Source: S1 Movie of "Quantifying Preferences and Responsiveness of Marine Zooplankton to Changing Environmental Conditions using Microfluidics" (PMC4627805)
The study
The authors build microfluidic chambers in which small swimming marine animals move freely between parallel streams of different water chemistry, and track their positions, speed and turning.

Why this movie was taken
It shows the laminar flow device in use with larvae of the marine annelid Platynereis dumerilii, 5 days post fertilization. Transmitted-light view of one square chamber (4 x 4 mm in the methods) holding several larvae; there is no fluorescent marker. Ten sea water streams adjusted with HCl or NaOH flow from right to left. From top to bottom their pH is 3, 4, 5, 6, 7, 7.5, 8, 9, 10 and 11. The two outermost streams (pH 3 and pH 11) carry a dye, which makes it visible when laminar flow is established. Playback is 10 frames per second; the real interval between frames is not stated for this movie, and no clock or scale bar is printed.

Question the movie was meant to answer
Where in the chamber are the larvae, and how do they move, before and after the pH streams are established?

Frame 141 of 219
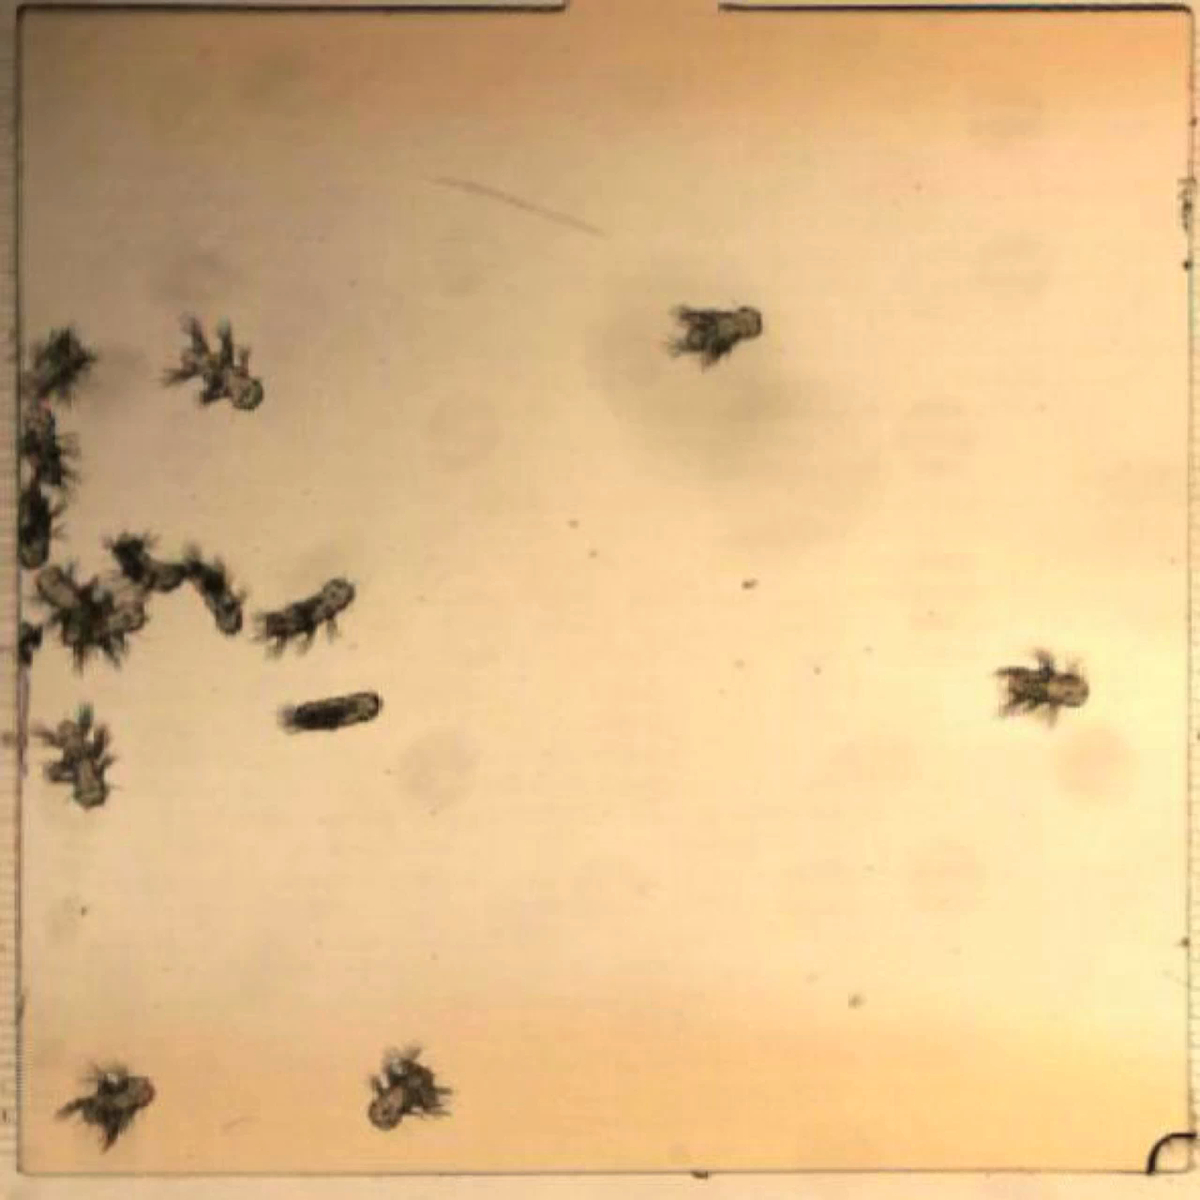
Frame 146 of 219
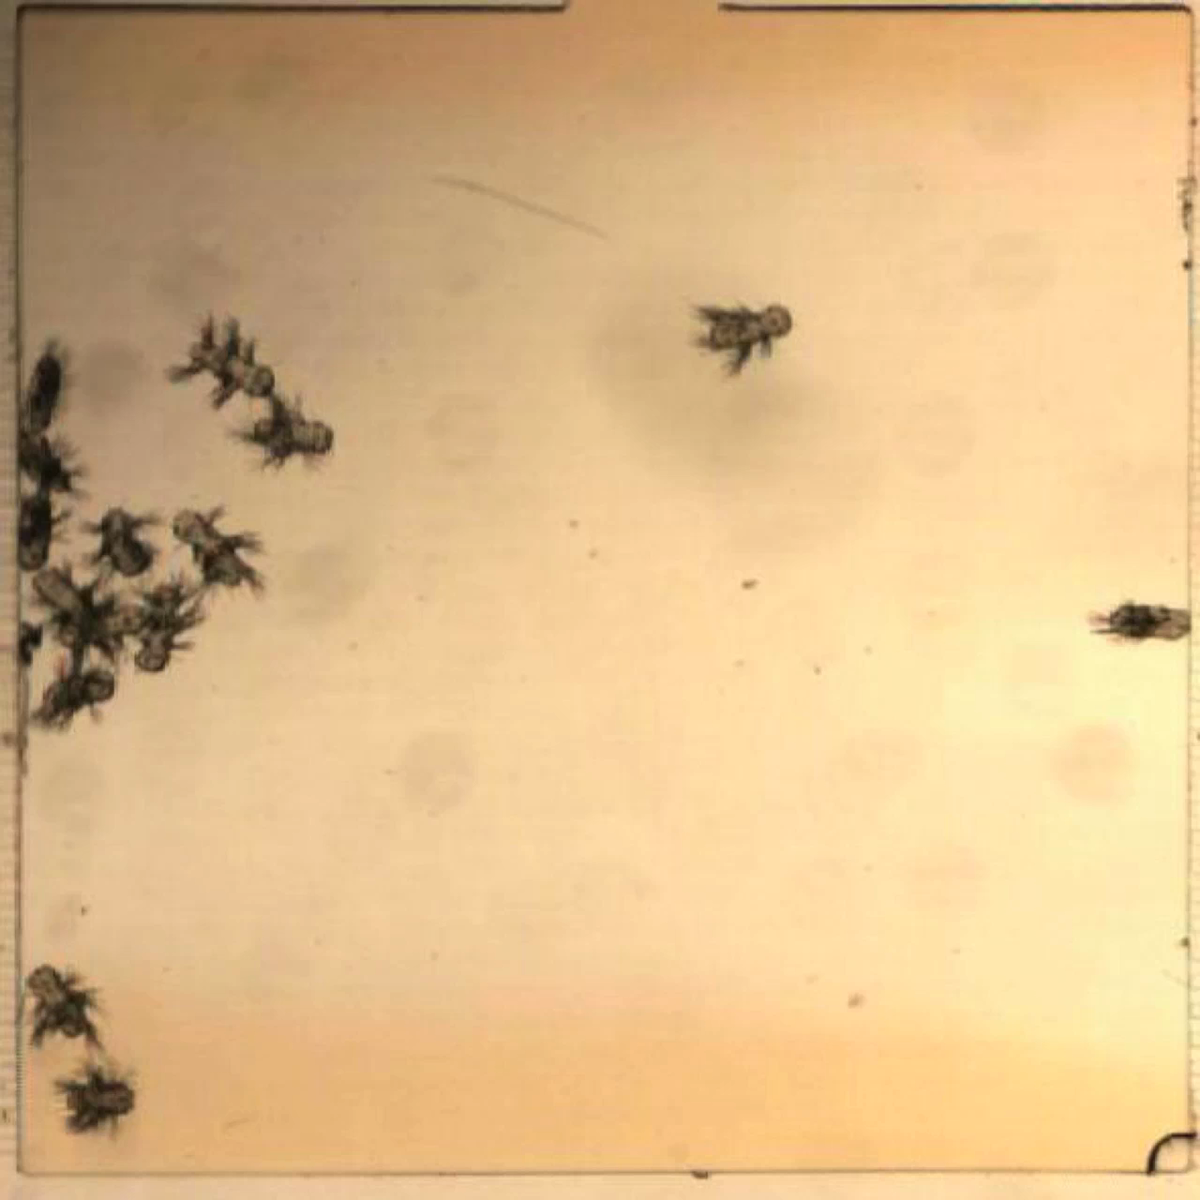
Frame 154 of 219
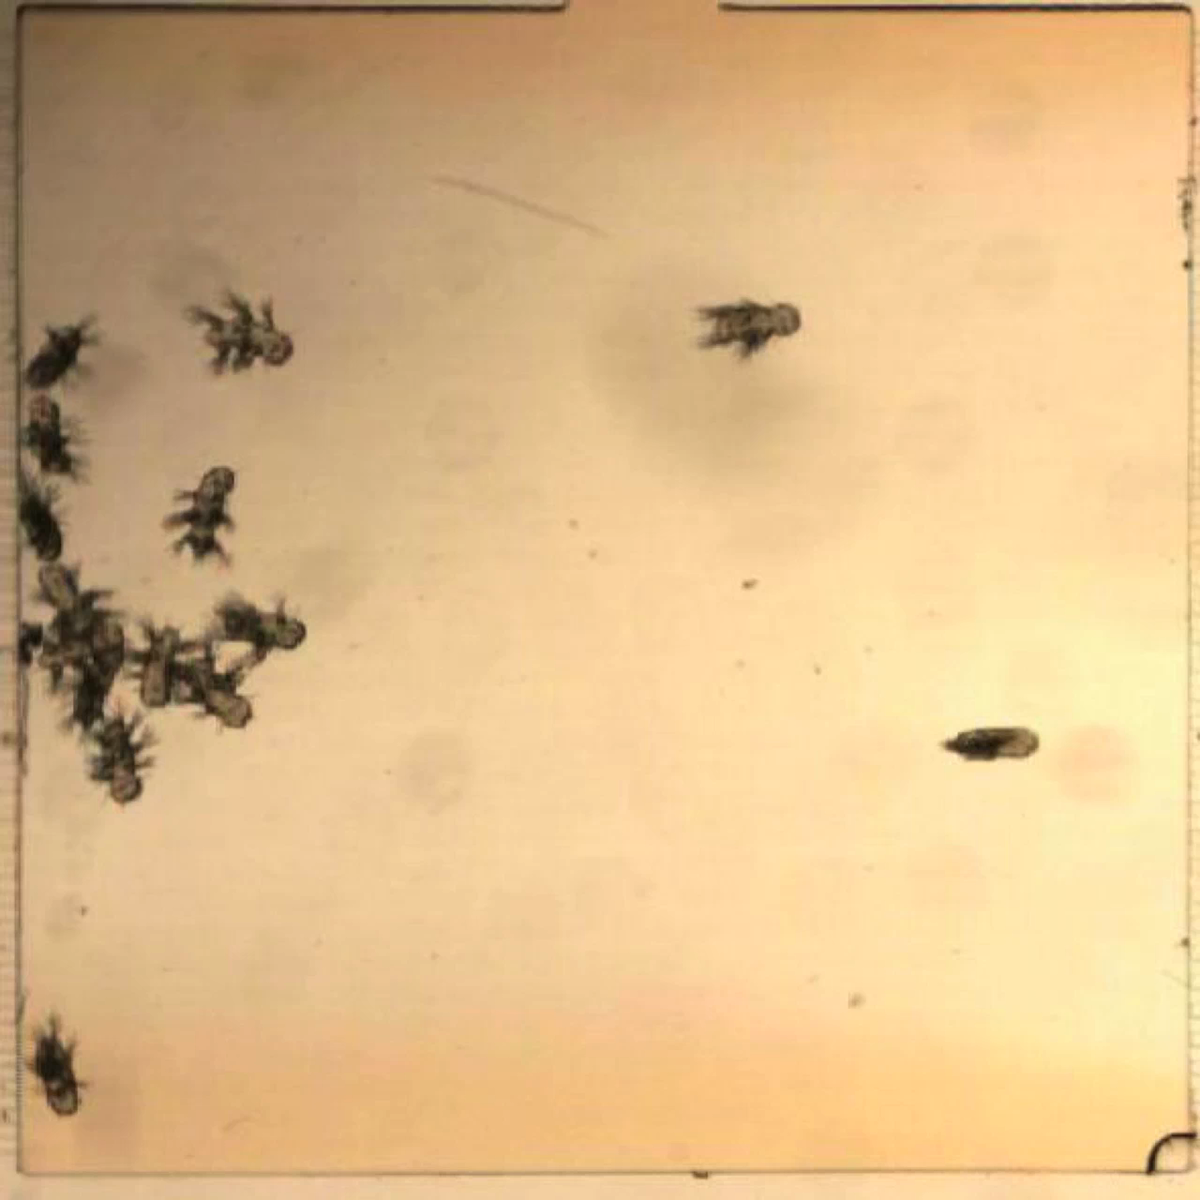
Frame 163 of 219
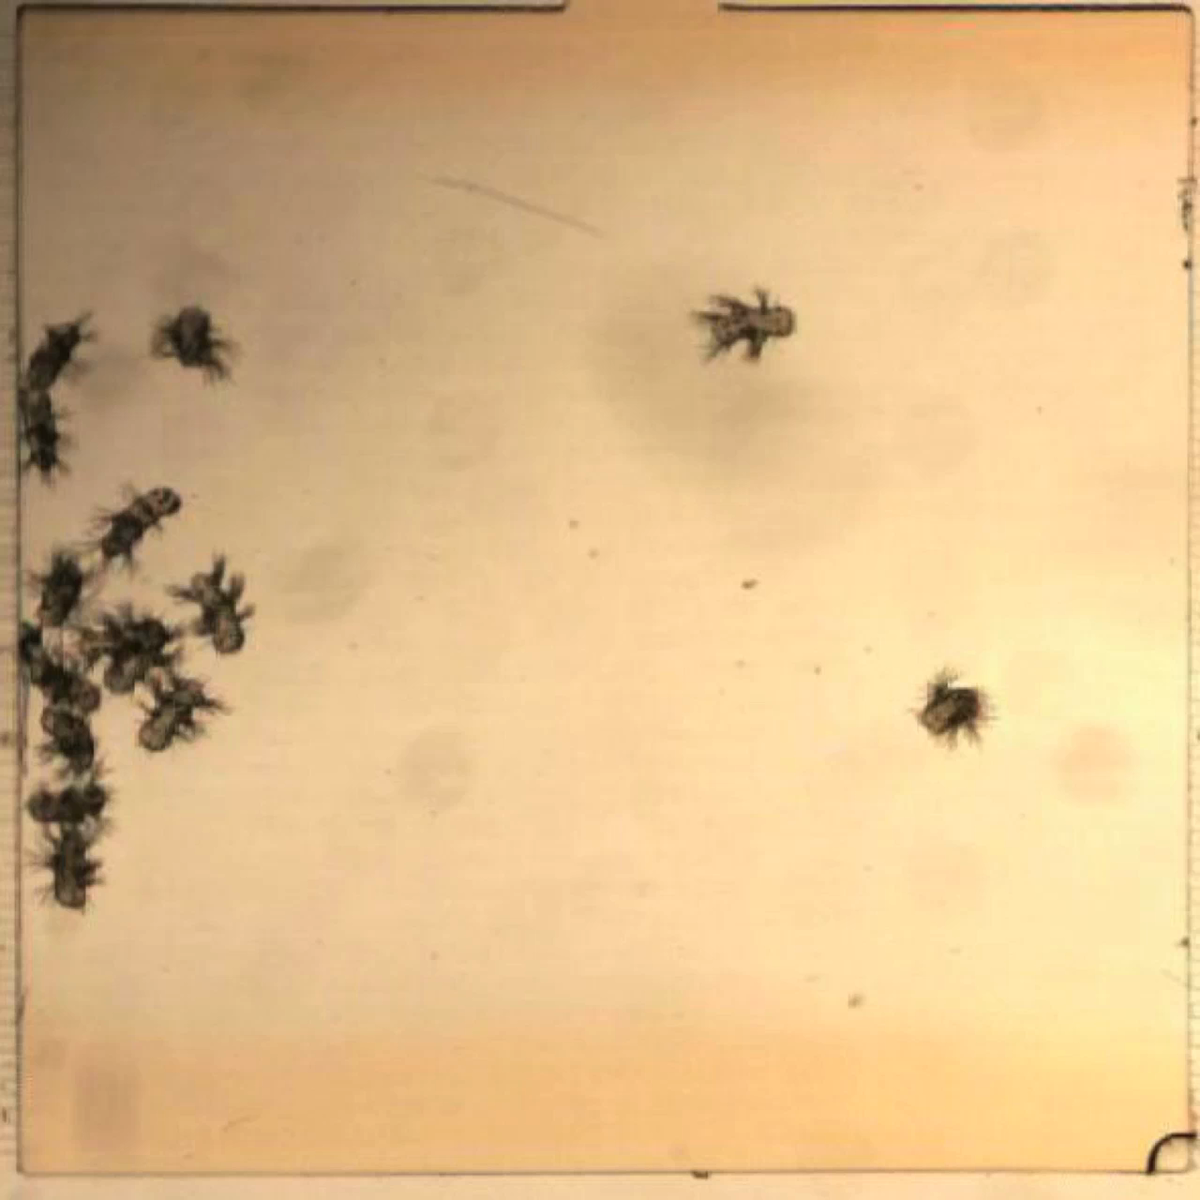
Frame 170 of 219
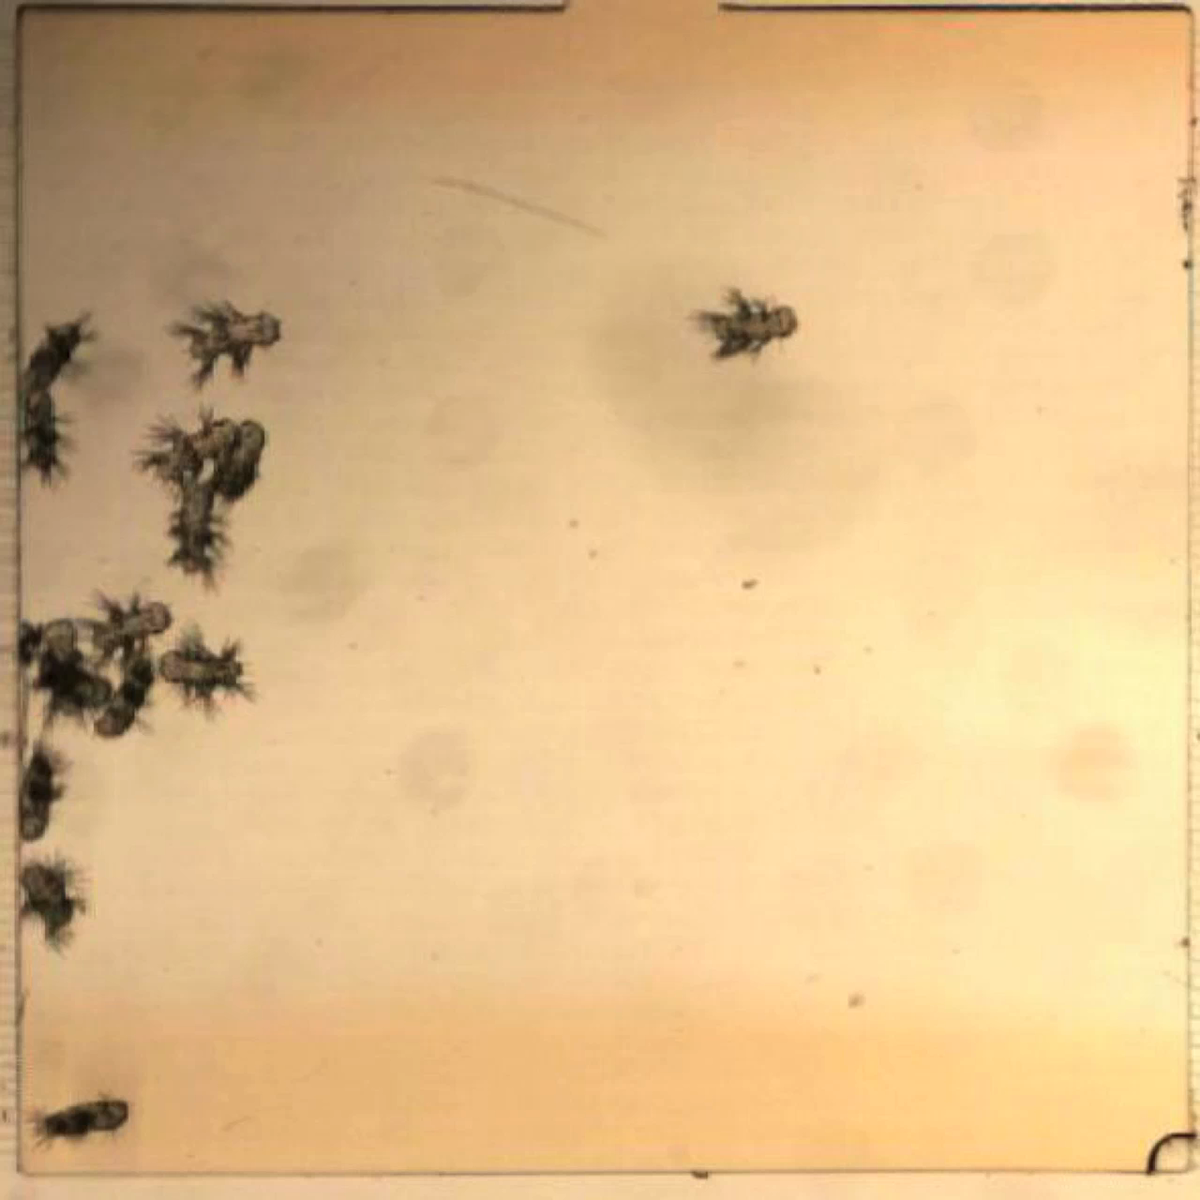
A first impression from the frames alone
Station-holder advances upstream in small steps, then contracts and launches, suggesting clinging or crawling rather than hovering. Seen: the larva stays at almost the same place from about 144 to 175, head mostly upstream, while its parapodia keep changing pose. By 179 it sits a fraction of a body length farther upstream and holds there through about 187. It is farther upstream again at 194 and 200, now turned head-up and compact, and has dashed into the acid dye by 206. Inference: step, hold, step suits a larva gripping the floor or roof and crawling against flow. A hovering swimmer should wander as thrust or flow varies, and a fixed silk tether should not let the whole body gain ground stepwise. A sessile-like hold within the current would be a third mode alongside cruising and drifting.

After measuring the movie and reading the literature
One worm larva holds, then steps, against current
One five-day-old ragworm larva stays in one spot in flowing water for 35 frames, moves a fifth of a body length upstream, holds for 11 more, then turns about and swims off; gripping or crawling on the chamber floor or roof, which larvae of this age can do, is the likeliest cause, but contact was not seen.

Contact with a surface, the test that the clinging claim needs most, cannot be made from this top-view movie, and my posture test did not separate clinging from swimming. What follows concerns one larva and one clean step.

Larvae of Platynereis at five days both swim with cilia and walk with bristled parapodia. Which is this one doing when it stands still in moving water?

The observation holds. For 35 frames (144-178) its position varies by about 3 px. At 178-179 head, centroid and tail shift 22-24 px upstream, a fifth of a body length, and stay for 11 frames. A step beats drift (dBIC 50-69) and jitter does not grow with time; the chamber did not move. A second shift at 190-191 leads into turning on the spot, not another hold, and the larva leaves at 203-206. The contraction may be partly foreshortening.

The interpretation stays open. In its favour, the body swings about a nearly fixed point. In the second hold that point stays within 1.6 px (about 5 um), against 3.2 px when angles are shuffled (p = 0.005); in the first hold the gain is small, 3.8 against 4.3 px. The step and bounded motion also fit. Against it, uneven legs appear in 42 of 46 hold frames but also in 70% of 80 fast-mover outlines, so they say little, and at 158-161 the larva draws its legs in without slipping.

A scan of open water found three holds from two larvae. The second larva, streamlined as if swimming, holds its upstream position within 4.3 px for 12 frames, so a low scatter alone is not grip. But it wanders sideways to 15.6 px by lag 6, as the first reader predicted for a hoverer. I put grip or crawling at 60%, hovering 22%, tether 15%, weak local flow 3%.

The source paper says its animals swim or crawl, citing this movie, and reports pausing. Figs 1-5 and the S1 text show nothing on holding against flow; the S1 figures could not be displayed. S2 has stop-and-go tracks without resolved posture. Crawling at this age is established, and a recent crawling study was done in still water. What remains new is one measured hold-step-hold under flow, cause unproved. Side-view filming, or stopping the flow during a hold, would decide it.

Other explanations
Ciliary hovering, about 22%. Seen: 1 other larva, in streamlined swimming pose at frames 149-160, holds x within SD 4.3 px over 12 frames, so low x scatter alone does not show grip. But it wanders as time passes: RMS displacement rises from 4.1 to 7.0 px in x and 4.3 to 15.6 px in y from lag 1 to lag 6, unlike the target. That supports the first reader's argument in part. Whether that larva is free of the walls is unknown.
Mucus or thread tether, about 15%. For: the fixed pivot, and turning about one place at 194-203. Against: the whole body gains ground upstream; spinning glands are described only in errant juveniles, a later stage (PMC3027123). No thread was seen or specifically searched for.
Weak local flow as the only cause, about 3%. Dye bands persist to frame 217; pump rates in Methods would give about 1.2 mm/s mean by arithmetic (assumed to apply here). Local flow was not measured.
Stage shift or tracking artefact: excluded.
Startle for the curled spiny pose at 194-203: possible, untested.

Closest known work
Nearest opened: PMC3027123 (passages): nectochaetes crawl with parapodia out of phase and swim with them flat or spread symmetrically; late nectochaetes mainly crawl. Same: mode and age. Left as new: one measured hold-step-hold under flow, mechanism unproved.
PMC9876572 (opened, passages): parapodial kinematics in crawling 4-day larvae, cycle about 0.7 s. Differs: no flow found in passages.
PMC13641892 (opened, passages): ontogeny of crawling on diatom biofilm; done in still water, flow named as future work.
PMC11407872 (opened, passages): settlement on biofilm; no locomotion against flow found.
PMC6294549 (abstract only): startle with raised parapodia.
PMC4627805 (source): swim or crawl, pausing.

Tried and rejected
Leg asymmetry as a sign of crawling: not specific, 70% of 80 fast-mover outlines also pass. Low x scatter as proof of grip: another holder is similar, though it wanders with lag. Larvae at y 710-760 in frames 121-138 as drifting controls: mismatch 0.07-0.29, mixed. Phase correlation for stage shift: meaningless on a featureless patch, replaced by a static mark. First generic tracker fragmented larvae. Depth from focus not attempted.

